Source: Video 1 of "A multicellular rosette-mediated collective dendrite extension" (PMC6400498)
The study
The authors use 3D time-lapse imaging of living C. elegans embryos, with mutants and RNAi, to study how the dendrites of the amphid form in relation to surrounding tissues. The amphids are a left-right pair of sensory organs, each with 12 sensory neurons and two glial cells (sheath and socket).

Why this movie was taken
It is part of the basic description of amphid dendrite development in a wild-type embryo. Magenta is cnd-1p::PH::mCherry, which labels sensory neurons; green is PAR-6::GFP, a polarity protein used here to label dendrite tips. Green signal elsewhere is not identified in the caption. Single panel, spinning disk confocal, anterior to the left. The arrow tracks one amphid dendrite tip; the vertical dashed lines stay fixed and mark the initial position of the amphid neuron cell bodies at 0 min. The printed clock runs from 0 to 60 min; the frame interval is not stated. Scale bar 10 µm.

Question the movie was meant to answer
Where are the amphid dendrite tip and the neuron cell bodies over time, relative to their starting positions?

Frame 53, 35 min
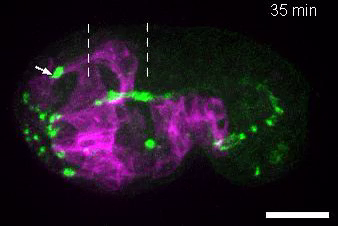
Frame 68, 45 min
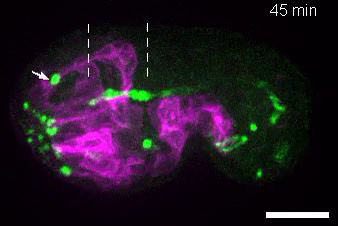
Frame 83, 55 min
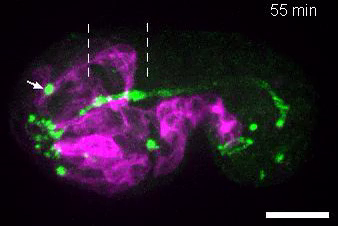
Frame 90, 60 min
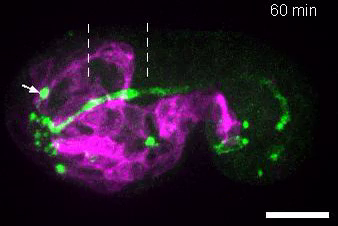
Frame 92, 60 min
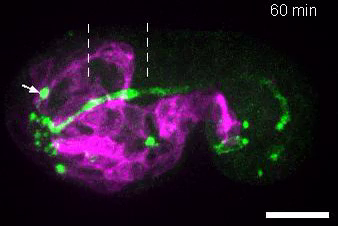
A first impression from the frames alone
The pharynx appears to slide forward as its apical line reaches the nose. Seen: from 45 to 60 min both bright swellings of the midline PAR-6 line shift toward the nose by roughly 1.5 µm while the line extends to the nose spots. The amphid cell bodies move much less, and the round PAR-6 focus behind the head neurons does not move forward, so this is not simply a whole-embryo shift. The notes report the foremost nose spots shifting slightly backward by 55 min. Known: in other work pharyngeal cells reorient, arcade cells become epithelial, and a late contraction pulls the pharynx forward and the mouth inward. Inference: the closing gap combines new apical surface with real traction on the pharynx, which qualifies the notes' view that PAR-6 mainly gathers in place. This traction coincides with the amphid tip's late speed-up, so both may draw on one head-wide force.

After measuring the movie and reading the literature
Embryonic pharynx line shifts forward toward the mouth
In one worm embryo, bright marks along the developing throat move about 1-3 µm toward the future mouth during the last 15 minutes while nearby nerve cells stay almost still, which fits a known step of throat attachment but does not show what force is responsible.

What is missing comes first: no pharyngeal cells are outlined and no 3D data or laser cut exist, so tissue motion is likely rather than shown, and force is untested.

As a C. elegans embryo starts to elongate, the closed pharynx primordium is joined to the mouth through arcade cells. PAR-6::GFP here marks a midline line that I read as the pharyngeal apical surface (inference from position; PMC7900421 reports PAR-6 in pharynx).

The movie holds 13 images, five minutes apart. From 45 to 60 min, in 1 of 1 embryo, 4 of 4 landmarks end closer to the nose: front swelling 2.9 µm, rear swelling 2.2 µm, bead behind 0.8 µm, and the front knob 1.7 µm by 55 min. The rear edge moves 1.9-2.0 µm at three thresholds and 2.1-2.3 µm after subtracting neighbour motion. Neurons under the line and the round focus go slightly backward, and amphid bodies hardly move. Shift decreases rearward, so the line stretches as it advances.

Simple in-place addition of PAR-6 is unlikely: signal leaves the rear swelling's old place while its peak is unchanged. Flow of protein inside still cells remains possible, and the front swelling dims. A head tilt is less likely.

The first step above noise is 45-50 min. An apparent start at 40-45 min did not survive the noise test. The gap ahead is at background at 50 min, interrupted at 55 and filled at 60. A continuous PAR-6 line cannot therefore have carried the first pull. Unlabelled arcade contacts or self-extension could explain it, but neither was tested.

The proposed common force with the amphid tip has mixed evidence. Over the last four steps the left tip correlates with the line (0.61), which favours it but rests on four points. Over nine steps the values are 0.27 and 0.00, and the right tip gives -0.14. The left tip's largest steps come while the line is still. In the dyf-7 stills of Figure 3E the tip stalls while the line's front looks further forward, though its rear does not visibly shift.

The source paper shows the line in Figures 1E and 3E but does not describe or measure it. The event is known: PMC4395870 describes linkage at this stage, lengthening, and opposed pulls. What is left is a timing order from one embryo, which needs 1 min 3D imaging of pharyngeal and arcade membranes in several embryos.

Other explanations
1. PAR-6 redistribution or flow in still cells (about 15%). For: front swelling dims, new signal fills the gap. Against: landmarks move in order, rear swelling keeps its peak. Cannot be excluded without cell markers.
2. Tilt or bending of the head in projection (about 10%). For: left tip and foremost spots drift 11-14 px ventrally. Against: knob-to-bead length rises from 73 px to about 93 px (last end point approximate), needing about 38 degrees of lost tilt while neighbours stay still (inference).
3. Whole-embryo drift (under 5%): neighbour subtraction makes the shift slightly larger, not smaller.
4. Within the best explanation, push or self-extension versus pull from the front: not separated. Displacement decreasing rearward fits a front pull slightly better (inference).
5. One head-wide force also driving the amphid tip (about 10%, a separate question from 1-3). For: left tip x steps correlate 0.61 with rear-edge steps over the last four steps, and both rise at 40-60 min. Against: four points only; over all nine steps r is 0.27 (x) and 0.00 (2D); right tip -0.14 and -0.13; the left tip's two largest steps, at 25-35 min, occur while the line is still.

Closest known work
PMC4395870 (opened) is nearest: the pharynx starts as a ball unconnected to the mouth, links to it at about 380-410 min, then lengthens along the axis; the epidermis is proposed to pull it outward while it pulls inward, with a FRET tension test. Same event and proposed forces; differs in not tracking PAR-6 landmarks in 5 min steps in the passages read. It credits Portereiko and Mango 2001 for early steps and for suggesting the force; that paper and Portereiko et al. 2004 were not available to open.
PMC7900421 (opened): PAR-6 imaging at the same stage; arcade cells polarize, constrict and connect mouth to pharynx; amphid tips are towed by epidermis, separable genetically from apical constriction. Differs: pores measured relative to the arcade front, not pharynx displacement.
PMC13072950 (opened): review of an arcade-cell rosette enriched in PAR-6, interdependent with epidermis and neuroblasts, which leaves room for head-wide coupling; primary source not found in the open set.
PMC7544503 (opened): earlier pharynx retraction draws neurons inward; different stage.
PMC2686152, PMC3764189, PMC6983721, PMC8551626 (opened): passages read give no forward displacement of the pharynx.
Left as new: only the order in one embryo, forward shift before a visible PAR-6 bridge.

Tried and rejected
My earlier claim that motion starts at 40-45 min, 10-15 min before the bridge, is withdrawn: that step (0.35 µm net) is within control scatter. The first ridge tracer lost the line and was replaced. Template matches of front swelling and knob at 60 min were ambiguous and not used. An outline attempt in a check was spoiled by the frame edge. The commissure-side magenta peak stays at 122-127 px from 40 to 60 min.

